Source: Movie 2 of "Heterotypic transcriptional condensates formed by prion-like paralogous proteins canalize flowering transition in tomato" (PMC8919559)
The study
The authors compare related ALOG proteins (TMF and its family members, the TFAMs), which act in the shoot meristem, using tomato mutants, imaging in plant cells and purified proteins. The TFAMs contain predicted disordered regions, so their physical behaviour in solution was tested.

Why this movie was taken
It is one of three matching movies, one each for TFAM1, TFAM2 and TFAM3; this one is TFAM2. There are no cells. Tomato TFAM2 fused to GFP was made in E. coli, purified, and diluted into low-salt Tris buffer, pH 7.4, in a multiwell plate. The matching still figure used 15 µM protein and 25 mM NaCl; the movie conditions are probably the same but are not stated separately. Green is GFP fluorescence, so it shows where the protein is; black is background with little signal. Single panel, confocal microscopy, 500 frames. Scale bar 10 µm. No clock is printed and the frame interval is not given.

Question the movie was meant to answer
How is GFP-TFAM2 distributed in solution under these conditions, and how do its shape, position and arrangement behave over time?

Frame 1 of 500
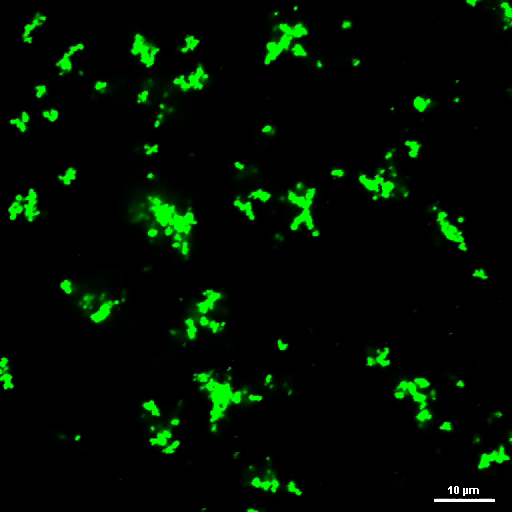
TFAM2 is an ALOG-family transcription factor of the tomato shoot meristem. Its ordered DNA-binding ALOG domain is flanked by predicted disordered stretches, which in many other proteins make weak, multivalent contacts that can pull molecules out of solution into a dense phase. Here only purified GFP-TFAM2 in low-salt buffer is present, with no DNA, partner proteins or cellular energy supply, so any assembly reflects the protein's own interactions, and movement should come from diffusion, settling or flow. Low salt probably favours assembly by leaving charge attractions poorly screened. The movie tests whether the dense phase behaves as liquid, fusing and rounding up, or holds its shape like a gel or solid.

TFAM2 has already assembled by this first frame: GFP is concentrated in scattered clusters, from roughly 1 µm specks to branched masses nearly 10 µm across, with little signal between them, although display contrast could hide dilute protein. The clusters look like micrometre-sized grains stuck in chains and forks, with notches and gaps still open. Surface tension would round freely flowing drops, so this suggests sticking with slow or arrested coalescence, as in a gel or aggregate. One frame cannot exclude slow fusion. Hazy patches beside some clusters are probably assemblies outside the focal plane.

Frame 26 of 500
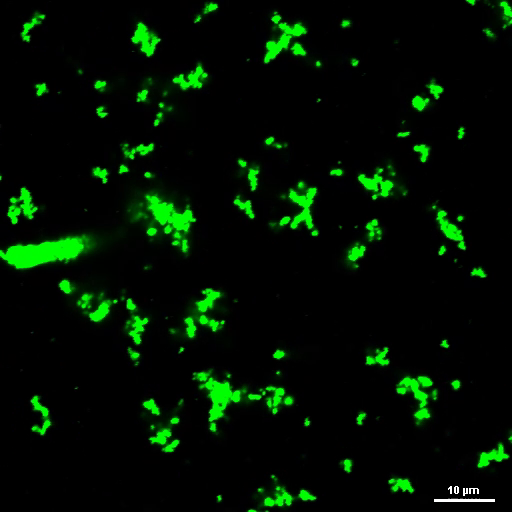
TFAM2 assemblies are arriving and collecting next to one another, but without merging like liquid drops. The largest branched masses keep both their place and their outline, down to individual notches and forks, so they have probably settled and stuck to the well bottom. Smaller clusters shift, tumble and enter or leave the focal plane, as expected from diffusion, settling or gentle flow. A grainy group comes to rest beside the large lower mass with its grains still distinct, which supports sticking with slow or arrested coalescence, though side-by-side position does not prove a bond. A small cluster next to the X-shaped assembly behaves differently: it hovers within a few micrometres, turning, fading and returning, so it is near but not yet held.

A dense, elongated mass, about 14 µm of it in view, lands near the left edge. Haze covers an empty spot first, then one end sharpens, and the rest follows toward the far tip over about five frames with haze still ahead of it. That order fits a preformed aggregate settling and tilting down into the focal plane, not growth in place. It stays elongated, but this short interval cannot rule out slow relaxation.

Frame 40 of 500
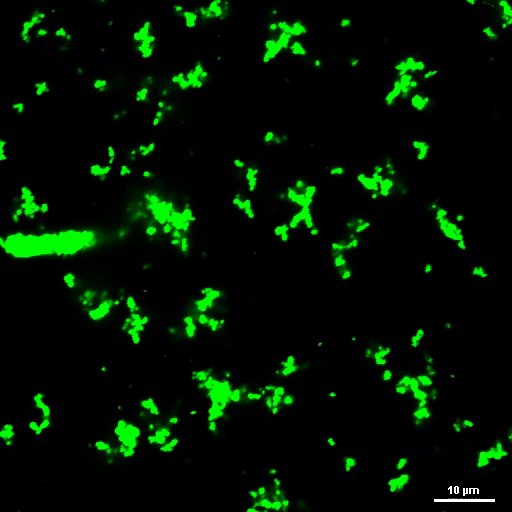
Preformed TFAM2 clusters keep arriving, probably settling from the solution above, so the crowding near the well bottom grows by delivery of whole assemblies. Beside the lower-left group, one spot is followed by hazy, scattered grains and then a dense, lobed mass within a few frames. That sequence fits a cluster descending or turning into the focal plane better than new condensation on the spot. A branched mass about 8 µm long appears the same way beside the upper-right pair. The neighbouring clusters keep their outlines, with no visible fusion.

The small cluster that had been tumbling beside the X-shaped assembly now stops: from about frame 34 it sits at the tip of one arm and hardly moves. It has probably stuck there or to the glass, and a thin dark gap and its own lobes remain, so it has been caught without merging. Mobile assemblies hold together too: the curved chain at lower left swings and tilts but stays a chain, suggesting contacts strong enough to resist both breakup and rounding. Not every neighbour is bound, since other small clusters leave. The long mass still drifts and turns by a few degrees, staying elongated like a stiff body.

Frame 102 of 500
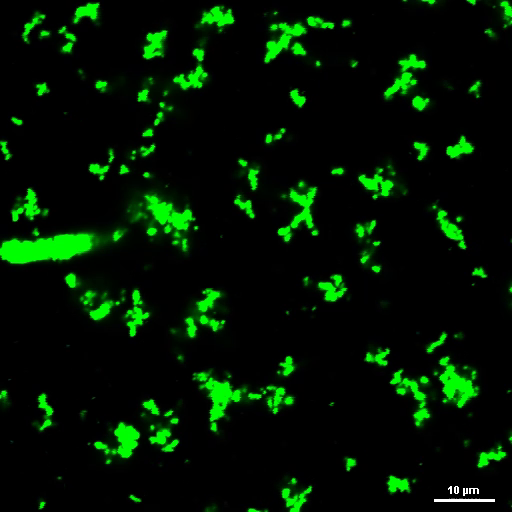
TFAM2 keeps building up near the well bottom by delivery of ready-made assemblies, now including one of the bulkier ones. At lower right, a very faint haze precedes a lobed mass about 8 µm across, which appears at nearly full size within about ten frames, far more abruptly than its later change. That fits settling into the focal plane, not condensation there. A smaller rosette below the X-shaped assembly arrives more gradually, first as separate spots and then as a compact cluster, probably as it descends or turns.

Once down, the large mass keeps its lobes and internal gaps for some 40 frames and does not flow into the branched neighbour beside it. The X-shaped assembly also keeps its arms, strengthening the case for gel-like or solid material, although very slow relaxation remains possible. Adhesion is selective or weak in places: a short rod lingers against that branched neighbour, changes angle, then disappears, and the looser chain near the X shifts several micrometres.

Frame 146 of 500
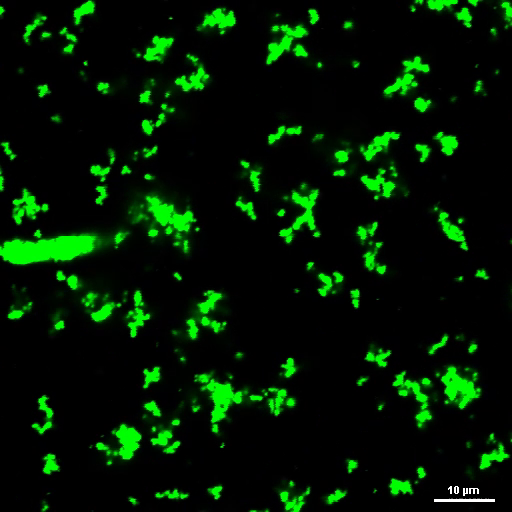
TFAM2 assemblies keep settling as ready-made pieces, and crowding near the bottom grows without visible droplet-like fusion. Above the grainy group to the right of the X-shaped assembly, haze and separate spots give way within about 15 frames to a branched mass roughly 6 µm long. It then stays put, and the grainy group keeps its outline. The short chain above the X gains an end segment that persists, either by end-on attachment or by part of it tilting into focus.

One arrival can be followed before it settles. The mobile cluster at upper right looks branched, then blocky, then compact, with lobes reappearing between, which is tumbling and not liquid rounding. It wanders back about 4 µm and, from about frame 132, comes to rest beside the short rod as a compact, lobed mass, with the rod unchanged. Attachment remains uneven: the rosette below the X shifts and opens into a C-shaped outline, probably by turning or loosening, and a visitor beside it comes and goes. The X and the large lower-right mass keep their form, and the long mass is now stationary relative to its neighbours, still elongated, further favouring gel-like or solid behaviour.

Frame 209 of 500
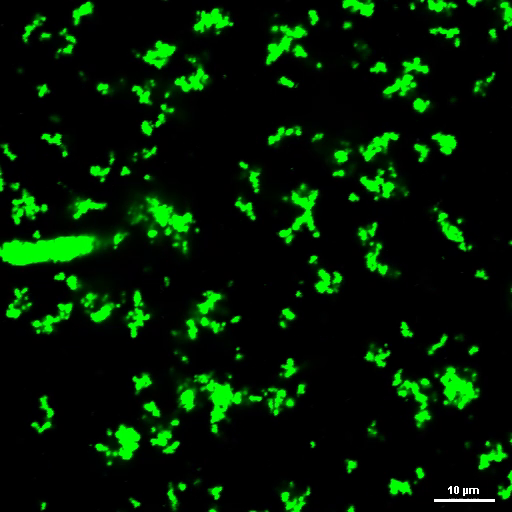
TFAM2 assemblies keep landing as finished pieces, and their motion on arrival shows how firmly the grains hold together. Below the long mass, a faint spot is replaced within about ten frames by a two-lobed assembly roughly 7 µm long. Its lower lobe then swings from shallow to steep by about frame 170 and back to shallow by about frame 200, while the upper lobe stays nearly in place. The lobes thus keep their form but hinge at a narrow, grain-wide joint, so the assembly is flexible where its contacts are fewest. At the far left, a cluster's thin arms fade and return while its base stays put, probably rocking through the focal plane rather than dissolving and reforming.

Just before the interval ends, another ready-made piece, a cluster with a long arm, appears above the long mass within about four frames. Contact still does not guarantee attachment. A compact mass settles against the large lower mass and stays as a distinct lobe, whereas an elongated visitor reaches the branched neighbour at lower right and then leaves. The rosette's C shape fills in again, making turning likelier than lasting loosening. The X keeps its arms, with no clear rounding.

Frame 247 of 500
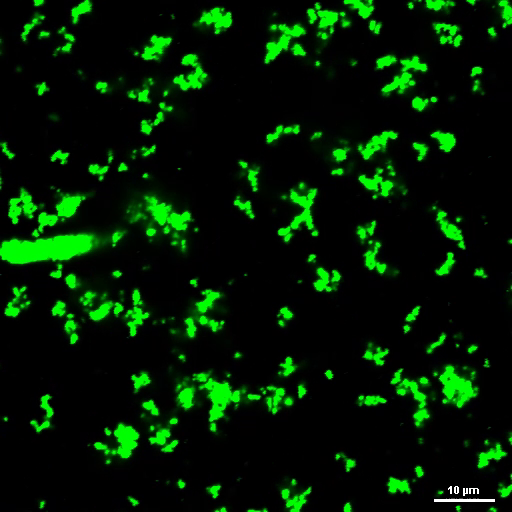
TFAM2 assemblies remain cohesive but are not all firmly anchored. The two-lobed assembly below the long mass reverses its earlier swing: its lower lobe passes back through steep and tilts slightly the other way, while its upper lobe stays nearly in place. That looks like thermal or flow-driven rocking about one sticky contact, with bending between lobes. Above the long mass, the newly landed armed cluster fades to part of its body, returns with its arm, and then looks bulkier as the arm dims and a small separate cluster lies beside it. Recovery of the same arm favours tilting through focus over breakage.

Delivery continues as well. Beside the big branched mass near the top, a grainy mass appears within about four frames and stays, its lower part fading in and out, so it too is rocking. A short rod comes to rest below the elongated cluster at far right and stays for about 20 frames, while a grainy chain appears left of the branched assembly at lower right and rotates there without breaking up. The X and the large lower-right mass still keep their outlines. Grains that hold together through rotation yet do not round up favour gel-like or solid contacts, though slow relaxation is not excluded.

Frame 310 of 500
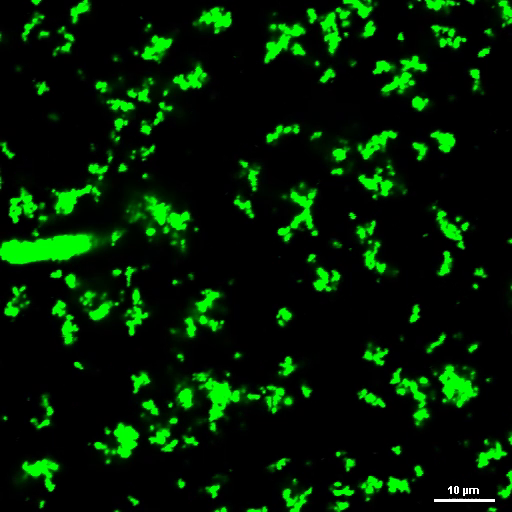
TFAM2 assemblies keep arriving ready-made and stay irregular once down. At lower left, a branched mass about 6 µm across appears within roughly ten frames, as haze, then separate spots, then a full outline, too abruptly to match the little-changing clusters around it, so it probably settled or turned into focus. Several others collect near the bottom edge, left of a compact cluster, and stay separate from it.

The armed cluster above the long mass fades and returns twice, then shows an arm about 4 µm long reaching right. It carried an arm in the same direction when it arrived, and a hazy stub stayed visible between, so this is most likely the same branch tilting back into focus. A small grainy piece appears just beyond the arm's tip. Farther up, a lobed visitor arrives and then resolves into separate pieces, by turning or by breaking at weak contacts.

The rod below the elongated cluster at far right remains, slightly steeper, suggesting a lasting but flexible attachment. The X, long mass and large lower-right mass show no clear rounding, so gel-like or solid contacts remain the better explanation.

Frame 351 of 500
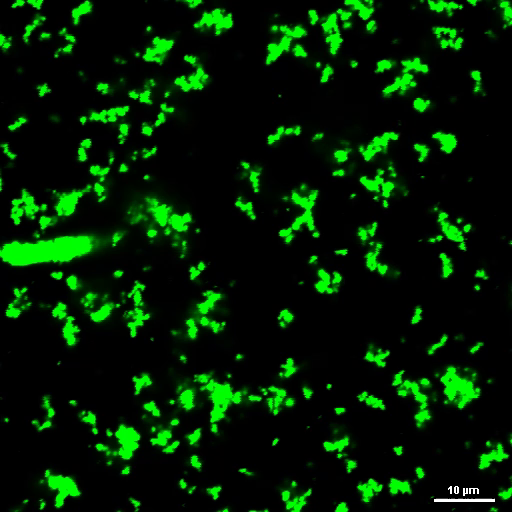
TFAM2 assemblies continue to meet, and some join end to end without becoming rounder. Below the long mass, a small rod shifts onto the tip of a grainy chain within about seven frames and stays there for the rest of the interval, making one longer, jointed chain. This is probably a new sticky contact, with the grains still distinct. The grainy piece beyond the arm of the cluster above the long mass brightens and stays, so that the arm, the piece and the cluster above now form a nearly continuous string; the arm itself persists, so it is more likely a real branch than a passing visitor.

Settling is not always final. The branched mass at lower left, which I took as down, keeps its arch and one leg for about 30 frames while its other limb fades and returns; it drifts a few micrometres and then abruptly changes outline near the end, so it is loosely held and turning. Most of the group left of the compact cluster near the bottom edge has dispersed. A long chain below the large lower mass also appears and leaves.

The X, the long mass and the large lower-right mass keep their forms, again favouring gel-like or solid contacts.

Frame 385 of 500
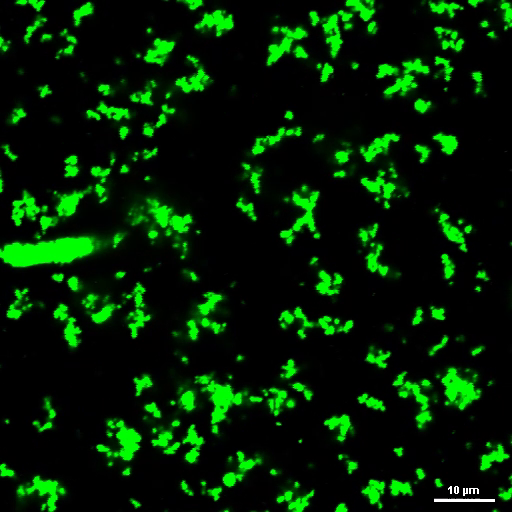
TFAM2 chains keep lengthening and crowding by contact between ready-made pieces. The largest arrival is near the bottom: two spots are followed within about ten frames by a branched mass with one bright, rounder lobe about 2 µm across, which stays beside an older small cluster. That lobe is already round when it comes into focus, so it is not evidence of rounding here, and saturated signal may hide grains inside it. The short chain above the X gains a segment at its left end late in this interval, giving a string about 8 µm long; this could be end-on attachment or a branch tilting into focus. Beside the compact cluster below the rosette, a small piece comes and goes, then a knobbly chain roughly 9 µm long appears within about six frames. That is too abrupt for growth in place and fits settling or turning into the focal plane. Whether it sticks is not yet clear.

A branched mass above and left of the pair of compact clusters near the bottom edge shows the assemblies' mechanics best: it changes from S-shaped to sparse grains to bulky to three-armed while shifting about 3 µm, probably tumbling on a weak tether or unanchored. Liquid rounding would not bring arms back. The lower-left mass still tumbles, while the X, the long mass and last interval's jointed chain hold their forms, as gel-like or solid contacts would.

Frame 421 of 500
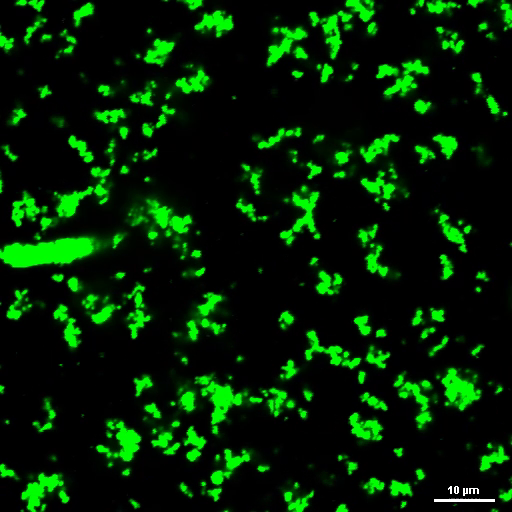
TFAM2 grains can hold to one another more firmly than their assembly holds to its surroundings. The knobbly chain that had arrived beside the compact cluster below the rosette did not bind it lastingly. It swings, breaks into faint, separate grains about midway, then reappears with its forked end and lumpy tail and ends several micrometres away, with a clear gap from the cluster. Recovery of the same architecture fits tilting through focus rather than dissolving and reforming, and the fork survives without rounding.

The hooked mass below it also moves about 4 µm, alternating between a hook and a bulkier form before showing lobes around a gap, so it is probably tumbling unanchored. The string above the X loses its bright left-end piece, regains it from about frame 411, and loses it again in the last frames. Its repeated return to the same end fits a loosely held piece tilting through focus better than detachment.

A small branched piece settles between the string and the X and stays, and others gather near the chain, while the X and long mass hold their outlines, still favouring gel-like or solid contacts.

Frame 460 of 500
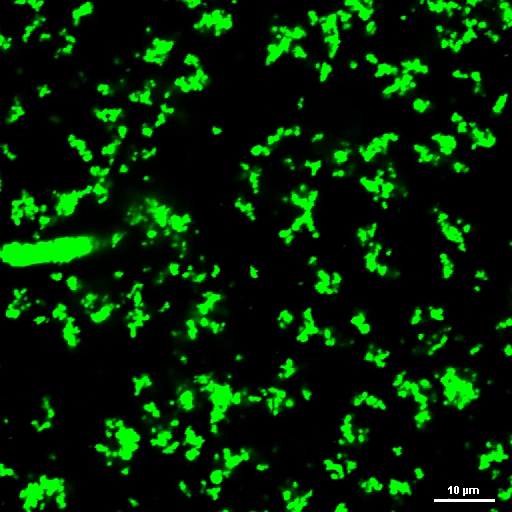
TFAM2 assemblies keep turning without relaxing, and the loosest ones now give the clearest evidence. The hooked mass goes from a hook to an open ring of grains, a narrow column, a bulky clump and a hook again, then back to bulky and to a column. Recurring outlines fit a tumbling, weakly held body seen from different sides, probably with some flexing; liquid rounding would run only one way.

The knobbly chain above it drifts about 3 µm back toward the rosette without losing its plan. Its fork dims near frame 451 while the tail stays sharp, and its tail fades to a grain and haze at the end while the fork stays, as if the chain were see-sawing through the focal plane; breakage is possible but less likely. The left-end piece of the string above the X also returns, dims and is bright again late on, so it remains loosely held there.

Delivery continues: a grainy chain replaces haze beside the compact upper-right mass, and small pieces collect below the hazy cluster right of the long mass. The X and the long mass still hold their shape, as gel-like or solid material would.

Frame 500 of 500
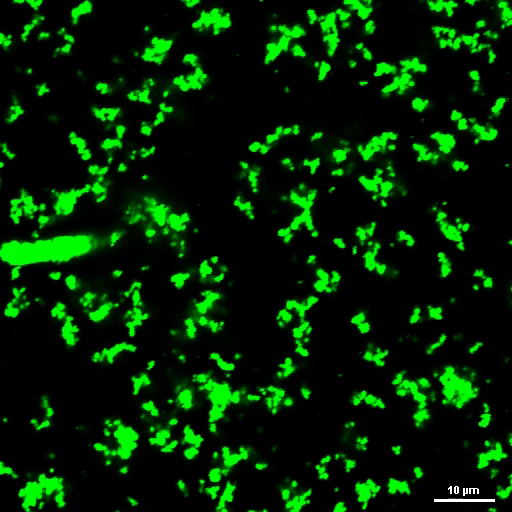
TFAM2 ends the movie as it began, a crowd of cohesive, irregular assemblies that touch and sometimes stick without rounding up. The knobbly chain stretches out until one arm of its fork nearly reaches the rosette near frame 469, fades in the middle and at its tail, then regains its grains, so tilting through focus explains last interval's faded tail better than breakage. By about frame 485 its upper end meets the compact cluster it had left, and it stays in contact while its tail swings downward and the fork comes back into view. This could be a renewed sticky contact, but the earlier separation suggests such contacts can be reversible.

A chain about 7 µm long appears below the jointed chain and turns while staying elongated. The hooked mass fades, returns bulky and hooked, then is largely lost from focus, so it remains unanchored. The left-end piece of the string above the X dims near frame 487 and comes back, so it still rocks but has not left.

The X, long mass and large lower-right mass hold their shapes to the end. Gel-like or solid assemblies fit best; without a stated frame interval or a test of molecular exchange here, very slow liquid relaxation cannot be excluded.

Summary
GFP-TFAM2, with no DNA, partner protein or energy supply, concentrates itself into dense assemblies, probably through weak multivalent contacts of its disordered regions, though this movie does not test which parts act. Clusters, chains and forks of roughly 1 µm grains already exist at frame 1, so their formation was not seen.

Crowding then rises through to frame 500, from about 5% to nearly 14% of the field, mainly because ready-made pieces arrive, probably settling from solution. A dense elongated mass lands near the left edge by frame 26, as haze that sharpens from one end, and is stationary from about frame 55. A lobed mass about 8 µm across appears at lower right by frame 102 and holds its form.

Many settled assemblies stay in place, while others rock, hinge, tumble or leave (frames 209–500). Some join: a small tumbling piece comes to rest at one arm tip of the X-shaped assembly near frame 34, looks joined by frame 102 and stays to the end, and a jointed chain forms by frame 351. This is fusion only in the sense of joining. Grains stay distinct after contact, and no clear coalescence or rounding appears, although saturated signal could hide boundaries inside the densest parts.

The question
GFP-TFAM2 forms irregular, branched clusters with little signal between them, rather than smooth round droplets or an even solution. Frames 1, 102, 247, 385 and 500 show this clearly, although display contrast could hide dilute protein. Over time the clusters become more crowded; anchored ones keep their outlines, while loose ones change position and apparent shape by turning. The X-shaped assembly (frames 1–500, apart from its added piece) and the lower-right mass (frames 102–500) show no visible relaxation. In the matching TFAM3 movie the assemblies are smooth and mostly round, so the branched form is not simply what any GFP fusion in this set does.

The movie therefore answers clearly for distribution and arrangement, but only partly for material state. Gel-like or solid assemblies fit best. The separate bleaching movie of GFP-TFAM2 favours gel over a fully locked solid: bleached patches regain about 30–40% of their lost signal by its last frame, slowly and incompletely. That estimate comes from saturated display values, and no frame interval is given, so very slow liquid behaviour remains possible.

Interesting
1. The assemblies look built from grains of similar size, near 1 µm. TFAM2 may first form small condensates that harden and then stick incompletely; in simulations of other proteins, condensates whose bonds strengthen before coalescence finishes stay non-spherical (PMC8924231). I am moderately confident of the grains but unsure of the sequence. Imaging from the moment of dilution, with higher resolution and FRAP of single grains, would test it.

2. Contacts between assemblies seem weaker than those within them: the knobbly chain left its neighbour by frame 421, then touched it again near frame 485 with its fork retained. Bonds may strengthen with age. I am moderately confident, since out-of-plane motion complicates contacts. Z-stacks, gentle flow, salt titration and a GFP-only or monomeric-GFP control would separate ageing, charge and tag effects.

3. The long mass is smoother and denser than the granular clusters. It could be a compacted aggregate or protein coating debris. Confidence is low because its signal looks saturated and the image edge cuts it off. Unsaturated imaging, transmitted light, and filtering or centrifuging the protein before dilution would help.

